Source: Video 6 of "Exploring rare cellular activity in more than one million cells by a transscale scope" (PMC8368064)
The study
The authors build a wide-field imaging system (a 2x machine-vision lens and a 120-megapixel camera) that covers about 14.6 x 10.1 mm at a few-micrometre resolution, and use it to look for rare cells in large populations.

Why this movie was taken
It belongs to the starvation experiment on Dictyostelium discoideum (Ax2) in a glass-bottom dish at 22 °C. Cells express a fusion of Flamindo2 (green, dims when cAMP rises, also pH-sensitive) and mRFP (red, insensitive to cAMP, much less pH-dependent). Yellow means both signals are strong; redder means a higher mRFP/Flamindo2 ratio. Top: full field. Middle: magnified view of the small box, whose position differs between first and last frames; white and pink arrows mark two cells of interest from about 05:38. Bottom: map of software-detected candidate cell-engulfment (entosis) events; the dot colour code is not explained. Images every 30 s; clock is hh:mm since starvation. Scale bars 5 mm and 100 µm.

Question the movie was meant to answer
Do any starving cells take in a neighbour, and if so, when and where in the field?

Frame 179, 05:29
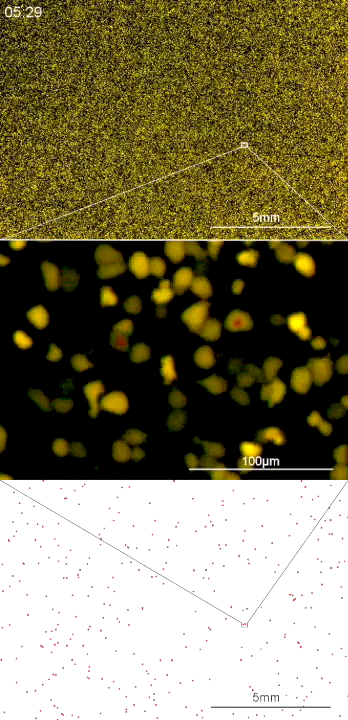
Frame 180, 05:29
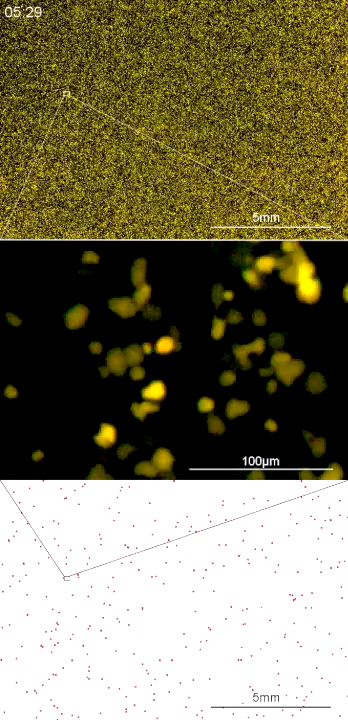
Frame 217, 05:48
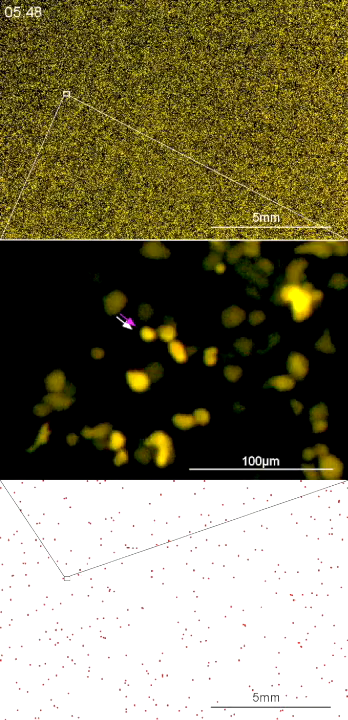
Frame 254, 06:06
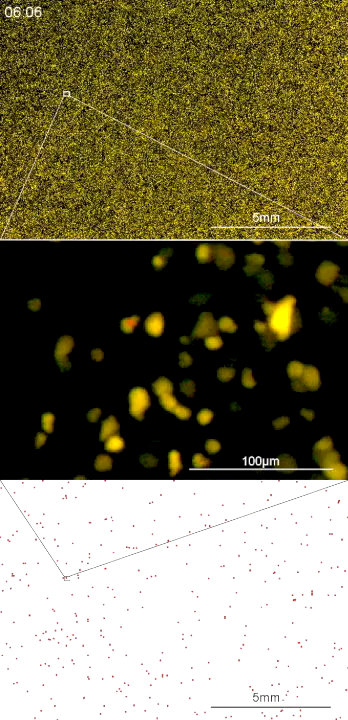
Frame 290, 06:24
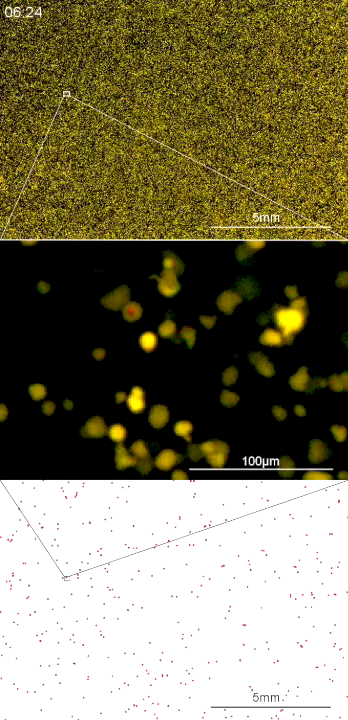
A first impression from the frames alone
The swallowed cell's Flamindo2 signal survives for about 10 minutes, then falls over a further quarter of an hour. Seen and measured in the notes: the two cells stay in contact from 05:42 and share one compact outline by 05:45-05:48, with total mRFP and Flamindo2 nearly conserved. The mRFP/Flamindo2 ratio stays ordinary until 05:55. An mRFP-rich zone appears at 05:56-05:57, and its ratio climbs through about 1.3, 1.8 and 2.2 to about 2.7 by 06:13. Known from other work: phagosomes holding bacteria acidify within minutes. Inference: there are two separable stages, a lag and then a slow ramp. The lag could be late sealing of the cup, late proton-pump delivery, or an intact live prey that defends its own cytosolic pH inside the vacuole until its membrane fails. In the last case the onset would mark prey death rather than vacuole acidification, because both reporters sit in the prey's cytosol, two membranes away from the host.

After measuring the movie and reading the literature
Swallowed amoeba dims late, then mostly levels off
In one filmed case, about eight minutes after two starving amoebae became one compact body, the inner cell's pH-sensitive green glow dropped within about two minutes and then mostly levelled off, so the reddening that seems to continue for a further quarter of an hour cannot be read simply as a slow fall in green light.

What could not be tested comes first. The moment the host closes around its prey is unseen, no marker reports pump arrival or prey death, and of two hosts that redden in view only one has a readable uptake. Video 4 was too compressed to test repetition. Everything below is one event.

A dim starving Dictyostelium host takes in a small bright neighbour. Their light adds up: about 38k red units before contact and 37-39k in the joined body. The body is compact by about 05:47:30. The bright core keeps an ordinary colour through frame 232. Between frames 231 and 235 peak green falls by a fifth while red does not change, and by frame 235 the disc ratio, 1.39, exceeds the 99th percentile of 140 other cells, 1.35. The onset is about 8 min after the compact outline and takes about 2 min. The first reader's lag therefore holds, measured from outline rather than closure.

The quarter-hour fall does not hold cleanly. The spot ratio climbs from 1.65 to 2.9, but the red excess of the whole body, which hardly depends on shape, is about 5k by frames 235-238, about 7k by 249-254 and about 7k at the end, with no trend over frames 244-264 (rho 0.16, n=18). Much of the later reddening fits a host that flattens and a passing reddening of the panel.

Several measurements cut the other way. The excess does rise over the whole span 235-286 (rho 0.50-0.57). It is temporarily higher in frames 268-273. Time predicts the spot ratio even when area is held fixed. At site 1 the spot jumps as its host rounds up, but local red excess also rises, from 4.2k to 6.4k, so this is not the clean shape control I first took it for. I put shape and host colour as the main cause of the late climb at only 0.55.

The cause of the lag is untested. Late sealing is simplest, since a dim lobe still extends past the lump at frames 230-231, and Dictyostelium phagosomes holding bacteria acidify in about 5-6 min. A living prey defending its cytosol is possible; mammalian inner cells hold their pH and then drop over hours.

The source paper already shows the lag: Fig. 6a is this event and its legend says the inside turned red within ten minutes of unification. Fig. 5g traces only cAMP pulses and Fig. S6b excludes bleaching as a cause. What remains new is small: a closer onset time and a caution that the displayed redness is not a direct clock of acidification.

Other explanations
1. Late sealing (about 0.45). For: closure unseen; a dim lobe still extends past the bright lump in frames 214-216 and 230-231; Dictyostelium phagosomes acidify within minutes. Against: compact outline at 216-218.
2. Early sealing, living prey holds its cytosolic pH, then fails (about 0.25). For: lag then rapid drop; mammalian inner cells have stable pH, then a sharper drop with death. Against: no death or membrane marker here; the mammalian process takes hours. Retained mRFP does not decide it, since a lysed prey in a closed vacuole would also keep it.
3. Late V-ATPase delivery to a very large vacuole (about 0.2). No marker; not excluded.
4. Other causes of the delay, or a mixture (about 0.1).
Separate question, the ramp: truly slow fall in green over 15 min as first read (about 0.3), mixture otherwise. For: excess rises over 235-286. Against: no trend in 244-264.
Artefacts: cAMP pulse (under 0.05): red lasts over 25 min, whereas single pulses in Fig. 5g are narrow, about 2 min. Channel misregistration or overlap (under 0.05): edge fringes occur (frame 213) but last a frame; peak red is unchanged at onset. Bleaching (under 0.02): Fig. S6b shows only about 4% mRFP loss over about 80 min.

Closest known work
Nearest: PMC8368064 (source, opened): same event and delay; no kinetics. New beyond it: a pixel-level onset (about 2 min step) and the caution on the later ratio, in one event.
PMC7822940 (opened): keima inside entotic inner cells; pH stable in live inner cells, falling with death. Same logic of a lag then a drop; mammalian, hours.
PMC2796722 (opened): Dictyostelium V-ATPase delivered shortly after uptake; bacterial phagosomes acid about 5-6 min after uptake (citing earlier work). Different prey and no reporter in prey cytosol.
PMC6382210 (opened): wild-type phagosomes acidify rapidly and stay acid until about 40 min (beads).
PMC1790701 (opened): D. caveatum engulfs live D. discoideum within 2-3 min of contact; no pH.
PMC11024195 (abstract only): tandem cytosolic probe in apoptotic targets separating engulfment from acidification.

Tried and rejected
First automatic track followed a wrong cell, discarded. Checked drift and repeated frames. Null distributions: 407 cell views for the spot ratio, 140 for the disc measures. Whole-body totals and shape-insensitive excess red with three host-colour choices; frames 255-257 and 287-290 dropped because the outline merged. Site 1 as second lag: first orange about frames 98-108, closure unreadable; as a pure-geometry control it came out mixed and that claim is withdrawn. Video 4 searches, strict detector validated on downsampled Video 6. Seven literature searches returned no acidification timing for a Dictyostelium cell eaten by its own kind; a limited search, not proof of absence.

